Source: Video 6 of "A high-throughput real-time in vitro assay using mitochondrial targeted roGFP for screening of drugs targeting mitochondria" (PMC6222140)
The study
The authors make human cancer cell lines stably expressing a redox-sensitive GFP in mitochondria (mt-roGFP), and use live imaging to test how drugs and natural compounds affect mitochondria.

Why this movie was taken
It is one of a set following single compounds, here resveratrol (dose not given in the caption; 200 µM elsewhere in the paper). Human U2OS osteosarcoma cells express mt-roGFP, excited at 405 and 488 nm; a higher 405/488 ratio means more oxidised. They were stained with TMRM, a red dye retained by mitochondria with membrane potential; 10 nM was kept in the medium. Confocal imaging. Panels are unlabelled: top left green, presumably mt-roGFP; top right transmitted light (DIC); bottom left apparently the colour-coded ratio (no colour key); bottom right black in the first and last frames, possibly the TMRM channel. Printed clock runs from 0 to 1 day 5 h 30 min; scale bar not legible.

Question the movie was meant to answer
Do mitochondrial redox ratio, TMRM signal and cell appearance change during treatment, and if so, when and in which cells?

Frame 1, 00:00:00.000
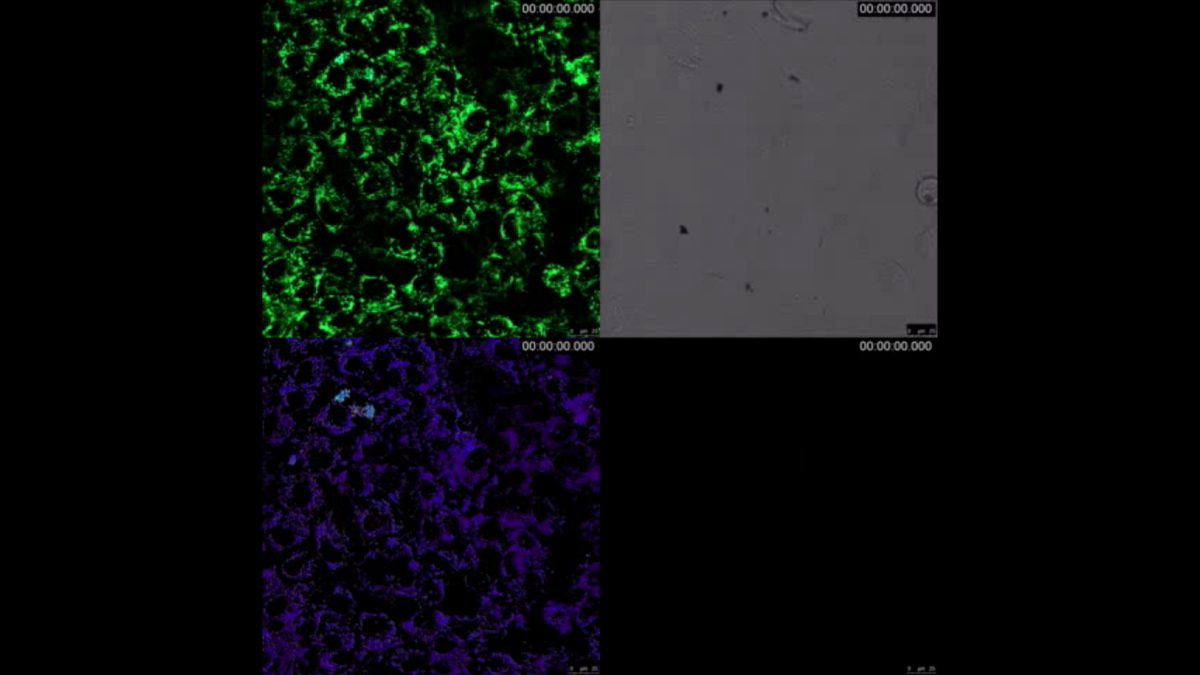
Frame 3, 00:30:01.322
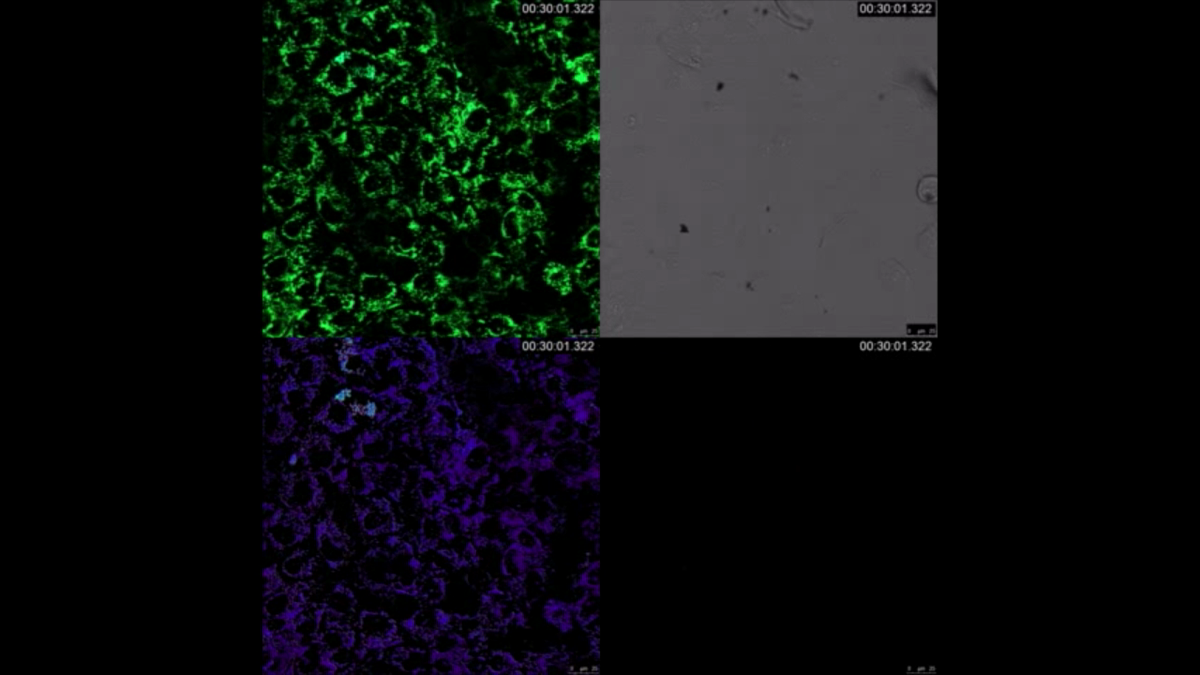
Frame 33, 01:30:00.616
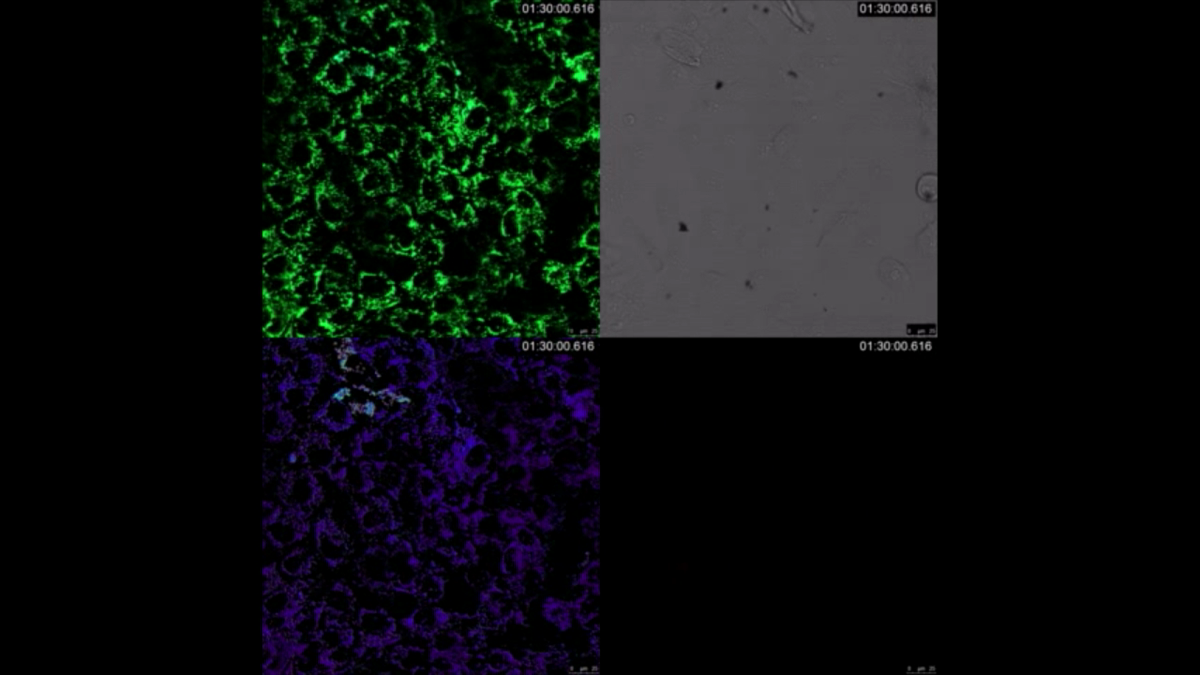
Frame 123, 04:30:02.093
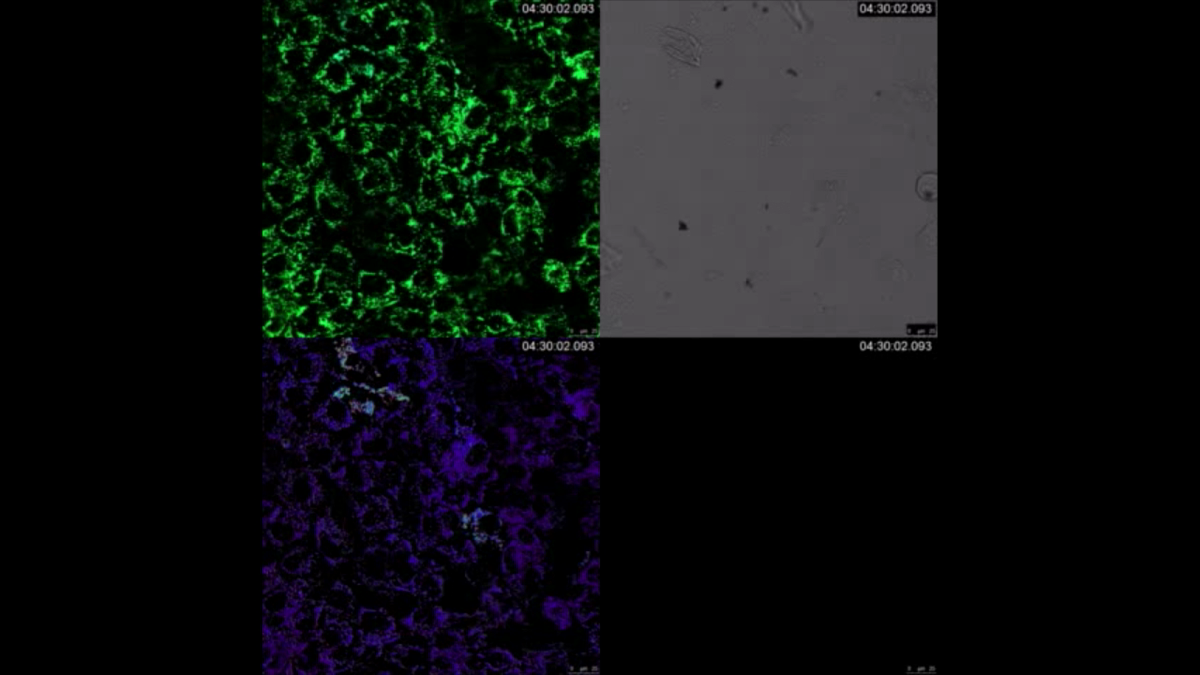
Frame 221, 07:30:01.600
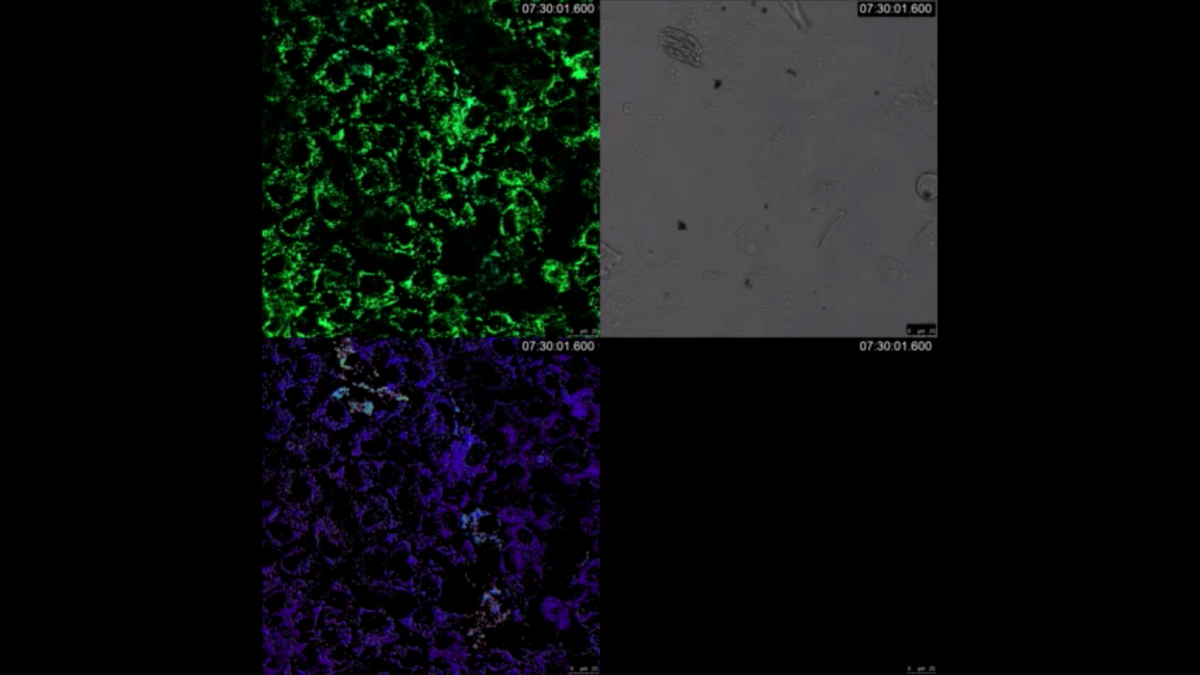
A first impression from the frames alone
Mitochondria are immobile and show no TMRM signal, yet most hold a low ratio for 29 h. Frames: granules keep their positions throughout and TMRM is never visible, but bright cells stay near the low end of the ratio scale. Established knowledge: roGFP needs glutathione and NADPH-driven reduction to stay reduced, so dead, de-energised cells would be expected to oxidise over many hours. Inference: reducing metabolism may outlast transport and potential, high-dose polyphenol may act as a reductant, or the sensor may be unresponsive in these cells. The individual cells that do switch argue against a universally dead sensor.

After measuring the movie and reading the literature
Motionless cells whose mitochondrial sensor stays mostly reduced
In the single resveratrol movie nearly all mitochondria stay where they were for 29 hours and no membrane-potential signal is seen from the first frame, yet the redox sensor stays near its reduced end and drifts slowly upward; whether these cells are alive, and what causes this, was not tested.

No file here tests viability, ATP, sensor range or potential before frame 1, so the cause of what follows is untested.

What is seen is real. After drift correction, fine green structure correlates 0.986 with frame 1 at 30 minutes and 0.79 at 29 hours, with hour-to-hour values of 0.97-1.00. The same measure falls to 0.24-0.56 in the first hour with EGCG, camptothecin and staurosporine. Camptothecin cells become as still only after about 15 h. The frames drift and fade, so they are not repeats. Stillness is not perfect: of 92 tiles, the most displaced tenth shift more than 1.7 px, and a few granule groups vanish.

No TMRM is visible, even at frame 1, while the same read-out finds it in four of five other movies. Loss itself is never observed; poor loading or display scaling remains possible.

The ratio stays mostly low, but 'hold' is too strong. Violet/blue pixels go from 98.7% to 90.7% by 24 h, and the blue/green index rises in 87 of 92 tiles. That rise tracks green fading (rho -0.42), so bleaching may contribute. It is not confined to one half.

The full combination is in one of one resveratrol movies and none of five others. In mmc8 and mmc9, TMRM loss is followed by 77% and 82% orange/red pixels by 1 h; colour scales lack keys, so this is semi-quantitative. EGCG shares little TMRM and low ratio but moves. Low ratio alone is therefore not peculiar to resveratrol.

I favour cells dead or effectively fixed by the first frame (0.45). The main evidence against is that camptothecin cells which become still are 92% orange/red at 24 h, and that some regions switch at different times. Energy-starved living cells (0.2), a reducing drug (0.15) and display or sensor limits (0.2) remain.

The source paper already says resveratrol causes early potential loss 'not immediately followed by redox changes or death', citing this video. It does not mention the stillness in the passages read. Fig. 2A and 4B show a higher resveratrol ratio than this movie, and Fig. 4B is named resveratrol in the legend but camptothecin in the text. I did not see the Supplementary Fig. 7 image, only its legend. Other papers opened cover resveratrol depolarisation and ATP-synthase inhibition. What is left as new is one motionless field with a slow ratio creep, more a warning about viability than a finding about redox biology.

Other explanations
(1) Living but energy-depleted cells, thiol reduction outlasting motion and potential: 0.2. FOR: regional switching at different times (not counted per cell); the paper's early potential loss without immediate redox change or death; reported ATP-synthase inhibition by resveratrol (review on platelets). AGAINST: 29 h without movement in most tiles; no ATP or viability test; in mmc8 and mmc9 loss of TMRM is followed by oxidation within an hour.
(2) Resveratrol acting as a chemical reductant: 0.15. FOR: low ratio despite apparent death. AGAINST: Fig. 2A and 4B show resveratrol raising the ratio in many cells. Test missing: resveratrol on permeabilised or fixed cells.
(3) Display or sensor limits (TMRM not loaded or scaled to black, ratio scale compressed, poor sensor range) as the main explanation: 0.2. FOR: no colour key; TMRM black already at frame 1. AGAINST: some regions do change colour, so the sensor is not universally dead; scaling cannot explain immobility.
(4) Repeated frames or codec freezing: rejected.

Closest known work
Nearest: PMC6222140 (source, opened). Same movie and cells; states early potential loss without immediate redox change. Left as new: only the measured stillness from the first 30 min in one movie, and the slow ratio creep. 
PMC5400554 (opened, passages): resveratrol 50-100 uM disrupts potential and kills mouse prostate cancer cells at 16 h without caspase-3; no redox sensor or motility. 
PMC12653729 (opened, passages; review): resveratrol inhibits F0F1-ATP synthase in platelets; no mitochondrial imaging. 
PMC9409450 (not opened, abstract only): effects of respiratory inhibitors on potential and ROS in whole cells. 
Title/abstract searches on resveratrol with roGFP, motility arrest after uncoupling, and sensor state after fixation found no paper with the combination.

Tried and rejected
Repeated frames: rejected. Codec stillness: rejected, since same-format movies fall to 0.24-0.56 in 1 h. No TMRM as sufficient cause of stillness: EGCG moves. Low-ratio-half effect: rho 0.05. Ratio rise from displaced tiles: rho -0.06; but rise does track green loss, rho -0.42, so fading is not excluded. CCCP/valinomycin stillness: one-hour correlation 0.78-0.82, higher than in the moving cells' first hour, but a different layout and unverified magnification, so not used as a clean control. Their merge-panel B/G was not used because the DIC overlay contaminates it. Scale bars could not be read. Individual switching cells were not segmented or timed.

